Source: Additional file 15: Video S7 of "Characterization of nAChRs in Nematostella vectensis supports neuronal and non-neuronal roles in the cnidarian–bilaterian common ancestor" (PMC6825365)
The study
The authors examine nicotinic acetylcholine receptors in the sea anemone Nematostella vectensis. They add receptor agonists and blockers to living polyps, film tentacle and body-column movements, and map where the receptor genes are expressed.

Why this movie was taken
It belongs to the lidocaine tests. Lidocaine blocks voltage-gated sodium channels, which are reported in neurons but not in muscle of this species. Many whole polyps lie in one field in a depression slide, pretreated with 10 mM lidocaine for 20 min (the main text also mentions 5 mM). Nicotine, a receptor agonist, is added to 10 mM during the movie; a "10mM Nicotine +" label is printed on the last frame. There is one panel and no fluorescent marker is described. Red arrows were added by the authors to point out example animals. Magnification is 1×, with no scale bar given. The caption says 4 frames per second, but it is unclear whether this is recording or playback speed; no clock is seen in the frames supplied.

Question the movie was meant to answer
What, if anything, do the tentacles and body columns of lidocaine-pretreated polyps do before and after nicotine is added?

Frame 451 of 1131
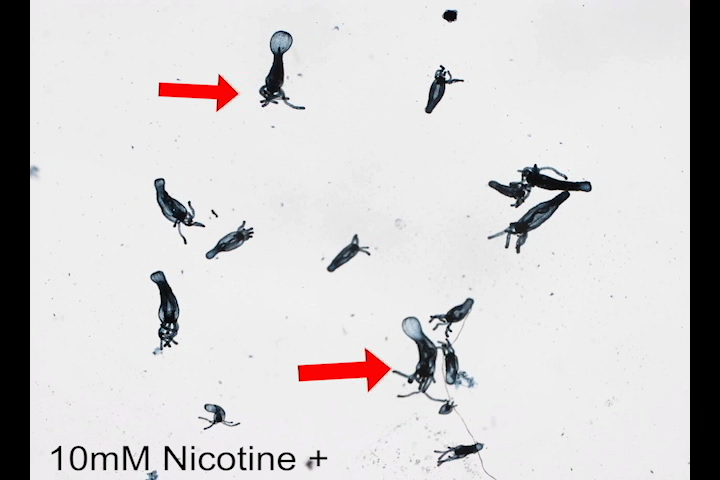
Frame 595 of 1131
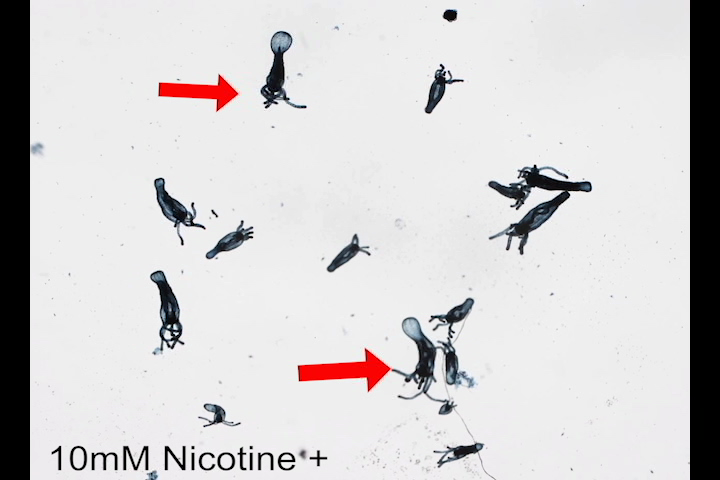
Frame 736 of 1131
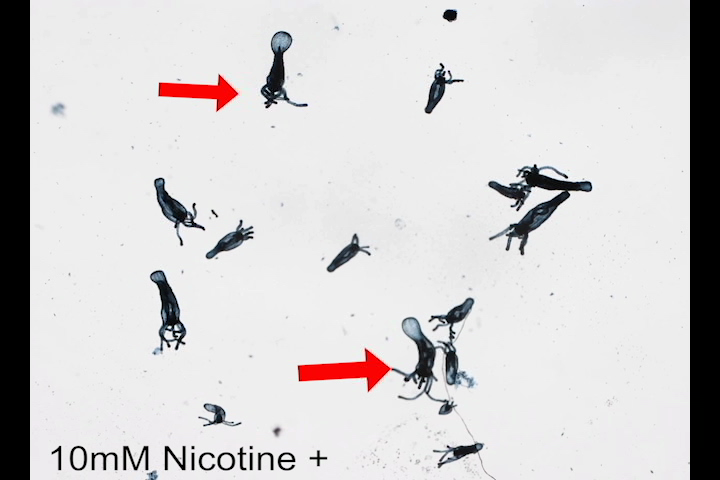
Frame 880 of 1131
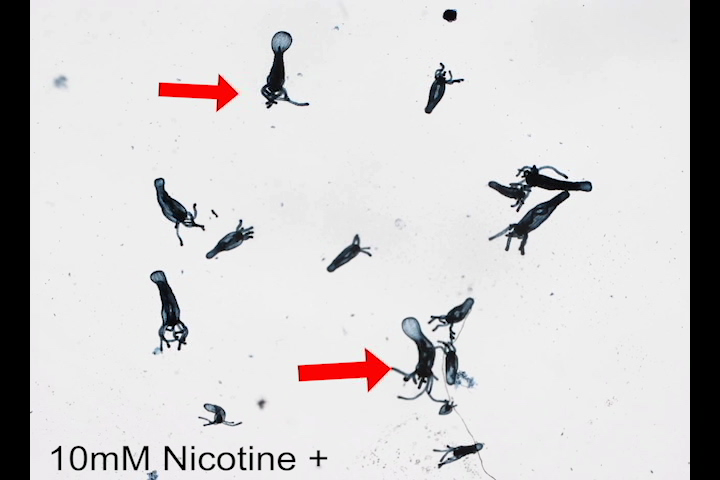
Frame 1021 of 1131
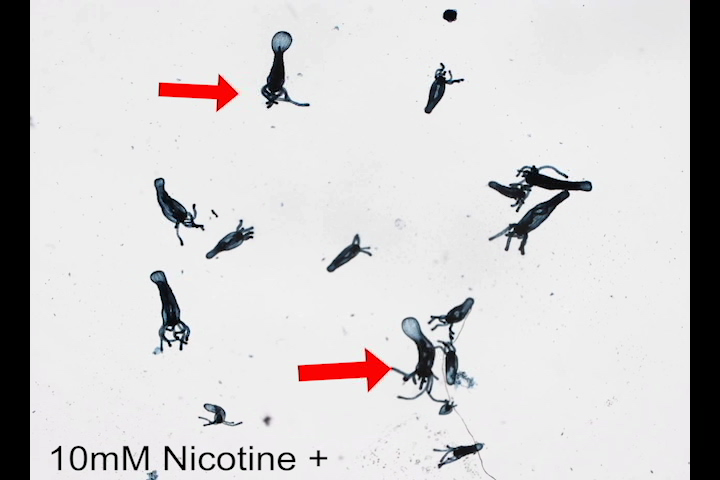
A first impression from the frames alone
A tentacle takes on a knobbly, beaded or corkscrew outline after nicotine and keeps it. Seen: before nicotine this tentacle has a fairly smooth outline. Dark knobs appear along it around frames 354-451, and it then stays beaded to the end while other tentacles are smooth. It is motionless then, so picture-mixing in moving parts does not explain the outline. Inference: local rings of circular contraction, a helical longitudinal contraction, or clumped tissue could make this shape. It would be a local, sustained change that the overall reading of 'no contraction, tentacles extended' misses. The tentacle may instead be wrapped round or stuck to the fibre.

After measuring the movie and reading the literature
Beaded tentacle is really two or three crossing tentacles
The knobbly outline that seems to form on one sea anemone tentacle after nicotine is the silhouette of two neighbouring tentacles of the same polyp, both already visible before the drug, later joined in the picture by a third tentacle from the polyp below.

The first reader saw one tentacle of a small polyp become knobbly or corkscrew-like after nicotine and stay so, and suggested a local contraction that lidocaine had not blocked. The limits come first: this is one site in one animal, tentacles are 2-3 pixels wide, no known beaded tentacle was available to calibrate the measurements, and after about frame 611 overlap prevents measuring single tentacles.

Enlarged, the spot has a simpler history. Before the nicotine label the polyp has two tentacles leaving almost the same point, a short one and a longer curved one, each with a dark rounded end. Between about 235 and 261 they merge in view into one dark strand, the 'smooth tentacle' around the time of nicotine. From 265 to 301 the strand widens and splits into two again. By 341-451 the end of the shorter one is the side knob and the dark end of the longer one the bottom knob. From 579 to 811 a tentacle of the polyp below, separate at first, comes to lie over or under the pair and adds another knob and a stem. The late 'beaded tentacle' is thus three tentacles of two animals.

Measurements mostly agree. The free part of the long tentacle is 1.9-3.1 pixels wide before nicotine and 2.0-3.0 in all seven frames measured at 303-551, without repeated swellings; a 5-pixel value at 611 is where the third tentacle touches. The short one offers too few points to test. Traced length ranges overlap before and after nicotine: 11.4-13.6 against 11.3-13.1 for the long tentacle, 6.2-7.3 against 6.6-8.5 for the short one. Against this, the long trace drops about one pixel between 303-341 and 451-611; tilt, tracing or slight shortening could explain it. With nicotine alone, 7 of 8 polyps with spread tentacles had most of them collapsed by the end, by eye.

The fibre runs separately while the knobs form. Interlacing combs only frames 233 and 263. None of three other films showed clear beading in sampled frames.

The paper scores whole-tentacle and radial contraction and does not describe beading. Its Fig. 4M-O shows another lidocaine-treated polyp with crossing, dark-tipped tentacles before nicotine. A weak tentacle ring muscle exists (PMC4088927), but nothing here requires it.

The changed outline is real; reading it as beading or coiling of one tentacle is wrong. What moves the tentacles, and whether lidocaine spares any slow bending, is untested. This says nothing about other animals in the film.

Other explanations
1) Rings of circular contraction in one tentacle. For: a tentacle ring muscle exists (PMC4088927). Against: each knob is the end or bend of a separately visible tentacle; width profile of the long strand not beaded; ring muscle described as weakly developed. About 1%.
2) Helical or partial longitudinal contraction by nicotine despite lidocaine. For: long trace about 1 px shorter at 451-611 than at 303-341. Against: before and after ranges overlap; in nicotine alone (S5), 7 of 8 polyps with spread tentacles at the start have most tentacles collapsed to stubs by frame 500, counted by eye. About 1%.
3) Wound round or stuck to the fibre. Against: fibre stays a separate line to the right at 197-301 and 451-661. Contact near 781-811 is possible. Under 1%.
4) Interlacing. Gives a comb edge at frames 233 and 263 only, not the lasting outline.
5) Debris. What arrives is a tentacle attached to the polyp below.

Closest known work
PMC6825365 (opened; source): same animals and drugs; scores complete tentacle and radial contraction and describes no beading. PMC4088927 (opened in passages): Nematostella tentacles have epidermal longitudinal and weak gastrodermal ring muscle; anatomy, not drug response, in the passages read. Three searches showed no title or opening on beaded tentacles. Nothing is left as new, since the beading is an overlap of tentacles.

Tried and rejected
Skeleton end points and holes in a fixed box: the box also cuts the lower polyp, and end points fell (12 to 6) rather than rose, so this was not used as evidence. Whole-polyp extent in S7 merges neighbours from about 451. S5 extent on one polyp (110 to 37 px) is crude: its first value is limited by the crop and probably includes a neighbour's tentacles, so the by-eye count is used instead. Several look-alike crops missed their target. Frame difference is contaminated at about 200-600. The width and length tests have no known beaded tentacle to serve as a positive control; the width test does register the touching third tentacle (5.0 px at 611).

